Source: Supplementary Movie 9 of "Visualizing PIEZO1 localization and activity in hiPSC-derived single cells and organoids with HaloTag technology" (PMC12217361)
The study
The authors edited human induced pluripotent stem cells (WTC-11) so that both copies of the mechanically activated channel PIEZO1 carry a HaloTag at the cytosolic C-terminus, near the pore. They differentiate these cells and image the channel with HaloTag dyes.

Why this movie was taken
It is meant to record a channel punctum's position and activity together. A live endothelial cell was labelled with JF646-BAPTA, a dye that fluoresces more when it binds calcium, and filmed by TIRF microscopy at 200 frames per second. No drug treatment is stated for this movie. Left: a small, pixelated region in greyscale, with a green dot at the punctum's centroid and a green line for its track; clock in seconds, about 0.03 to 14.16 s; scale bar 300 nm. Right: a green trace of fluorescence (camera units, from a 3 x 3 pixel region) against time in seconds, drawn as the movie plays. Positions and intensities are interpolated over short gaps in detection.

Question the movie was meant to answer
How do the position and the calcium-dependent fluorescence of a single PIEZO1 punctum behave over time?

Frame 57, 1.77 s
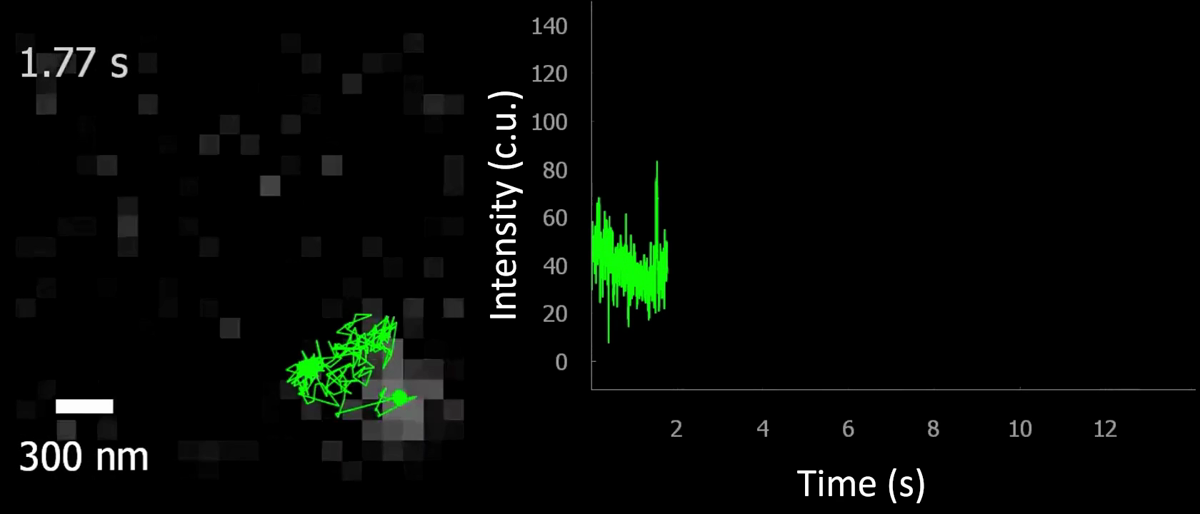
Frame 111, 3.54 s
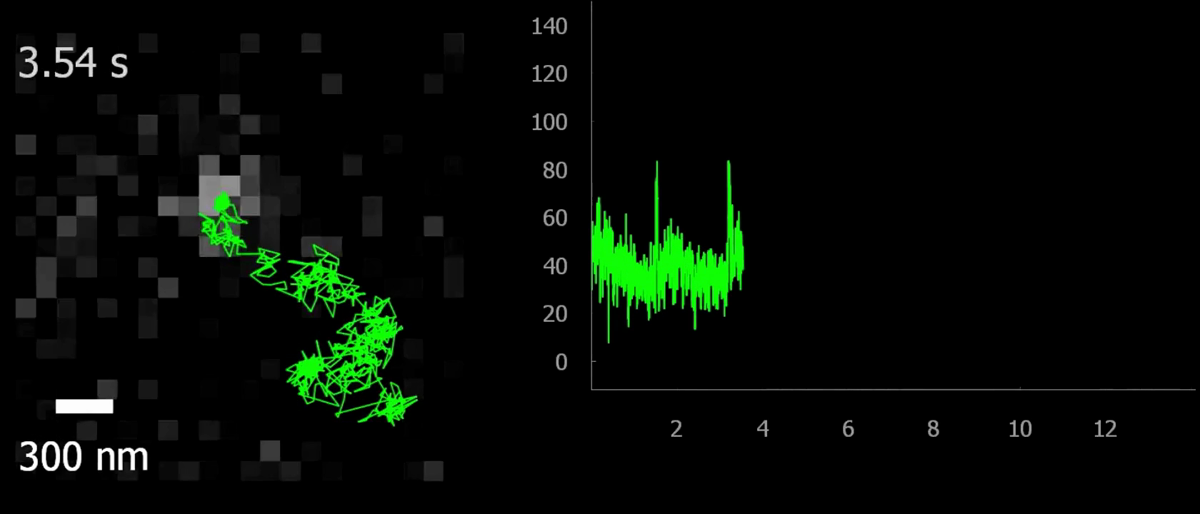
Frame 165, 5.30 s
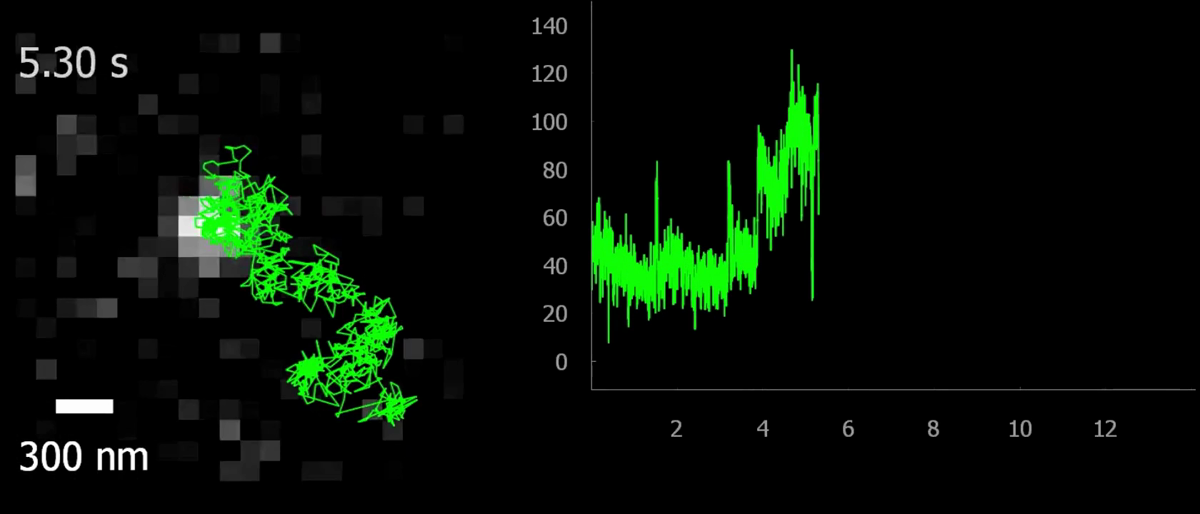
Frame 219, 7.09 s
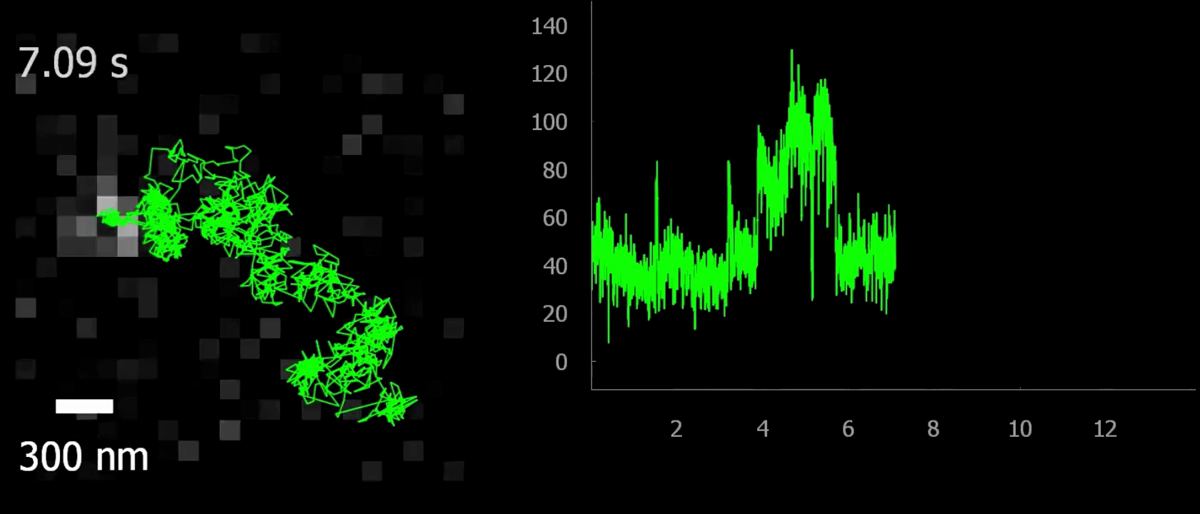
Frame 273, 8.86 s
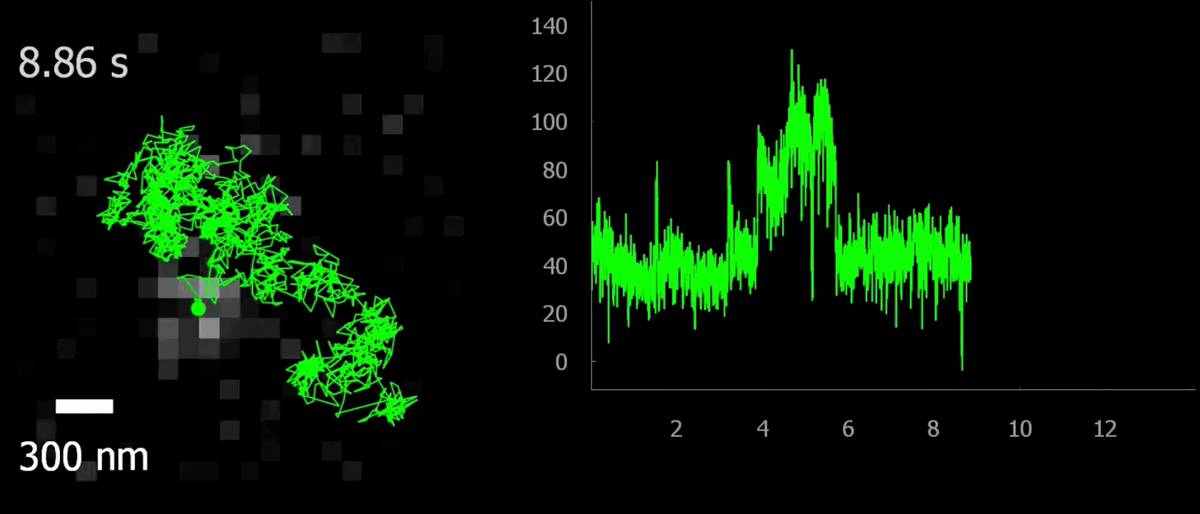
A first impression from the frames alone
The bright episode climbs gradually after an abrupt start. Seen: the signal jumps to about 80-100 units near 3.9 s, sags to about 70, then climbs over roughly half a second or more to about 95-130. After the 5.15 s plunge it forms a second, dome-shaped hump up to about 118 before dropping. Established: a single dye switching on or off should give a flat plateau with abrupt edges. Inference: a steady one-dye switch does not explain the climb. It could reflect rising open probability with unresolved openings, growing local calcium, progressive dye occupancy, several closely spaced steps, or the punctum settling deeper into the evanescent field. The same membrane gives only about 45 units at other times, so height alone would have to change a lot. If gating causes the climb, the channel's activity builds over hundreds of milliseconds rather than inactivating.

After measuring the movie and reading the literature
Bright episode is mostly a doubling of brightness
In the one bright episode of one moving PIEZO1 spot, the light abruptly doubles for about 1.8 seconds, and the apparent climb inside it is small enough to be mostly a second light source plus ordinary brightness changes along the path, so it is not evidence that channel activity builds up.

The claim under test is that a PIEZO1 punctum's calcium signal builds up gradually within a bright episode, hinting at channel activity that rises rather than inactivates. There is one such episode, in one punctum, and the tests that would decide the cause (a calcium-insensitive reference dye, calcium removal, raw 200 Hz data, more mobile puncta) cannot be run here.

What is seen: the plotted signal goes from 46 to about 79 units at 3.9 s, sags to about 70, reaches 100 near 4.7 s, plunges at 5.15 s, forms a hump near 98 and falls to 43. Fitting the whole spot, with display clipping modelled, gives the same course at unchanged width, so the measuring window, defocus and a crossing spot are unlikely. Both edges are about two-fold and complete within one displayed frame.

"Gradually" is weaker. On image amplitudes a single step near 4.6 s and a ramp are nearly tied; on the plotted trace a step beats one straight line, but a three-segment line fits best of all. The rise is about 1.3-fold, and changes that large occur in 5-7% of neighbouring windows of the ordinary baseline.

The most informative test used the punctum's other visits as a brightness control. Places occupied later in the episode are 10-18% brighter even when the spot is dim. Divided by that local brightness, the episode stays near two units: 2.09, 1.88, 2.13, 2.38, 2.05. The first reader argued that height would have to change a lot. With a second emitter supplying the doubling, only modest modulation is needed. This test did not remove the climb entirely: depending on smoothing, the remaining rise has P between 0.12 and 0.001, the hump stays near 2.4 units, and place predicts baseline brightness only weakly (Spearman 0.21-0.29).

Neither of two other movies shows a comparable climb; both are immobile puncta. Movie 8 has similar one- and two-unit plateaus.

The paper plots the trace in Fig. 3J without discussing the climb. The nearest paper opened, using the same dye on Orai1, shows abrupt blinking on these time scales, suspects Z movement behind slow fluctuations, and regards the PIEZO1 events as consistent with blinking. That leaves little new.

My reading, about 65% likely and inferred: a second dye or channel switches on and off on the same moving punctum, and slow brightness modulation shapes the top. Gating and blinking cannot be separated. Rising channel activity is not excluded, but this single record does not support it.

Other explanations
1. Staircase with a third emitter flickering unresolved in the punctum (0.15). For: one step matches a ramp on image amplitudes; peaks reach 130 c.u., about three units. Against: levels 72, 88, 100 are not multiples of 40; envelope width (31-54 c.u.) is not clearly wider than Movie 8's high plateau (34-48).

2. Channel activity, local calcium or dye occupancy building up (0.1). For: a residual rise survives position correction at two of three kernel widths; a piecewise-linear shape fits the trace best. Against: two-fold abrupt edges; climb at the edge of ordinary baseline change; the authors expect near-simultaneous dye response (Kd 0.14 uM against >15 uM near the pore). Decisive test (reference dye) not available.

3. A separate punctum crossing or merging (0.05). Against: no widening, co-movement for 1.8 s. A very close, co-moving partner is not excluded.

4. Height or focus alone for the whole episode (<0.02). Against: single-frame two-fold edges; the same places are dim on other visits.

5. 3x3 region, tracking or saturation artefact (<0.03). Against: whole-spot fits with clipping modelled show the same course.

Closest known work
Nearest: PMC13192893 (passages read), same dye on HaloTag-Orai1. It shows JF646-BAPTA blinking with bright times of about 0.1-1 s and abrupt edges, suspects Z movement in the evanescent field behind slow fluctuations over seconds, and says events in this PIEZO1 paper are consistent with single-dye blinking. Same: dye, TIRF method, both ingredients of my explanation. Differs: Orai1; it does not analyse this mobile trace. Left as new: only the position-normalised reading of this one trace.

PMC12217361 (source, passages read): multiple levels and evanescent-field caveat.

PMC8555984 (passages read): Piezo1 channels act independently in patch clamp, against cooperative build-up; no dye imaging.

PMC11007442 (passages read): discrete Piezo1 subconductance states at steady state, recorded electrically.

PMC12820997 and PMC6685976: search abstracts only, not opened.

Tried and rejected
Recovering single 200 Hz samples: not possible at video resolution. The first spot-fit script failed on an array size, fixed in a check. Free-width integrated light was too noisy at baseline (r = 0.18 with the trace), so fixed-width amplitude was used. The first time axis for Movie 8 was miscalibrated, corrected in a check. Dot detection worked in only 31 frames, so positions come from the fits. ROI artefact, saturation, defocus and a crossing spot were tested and found unlikely.

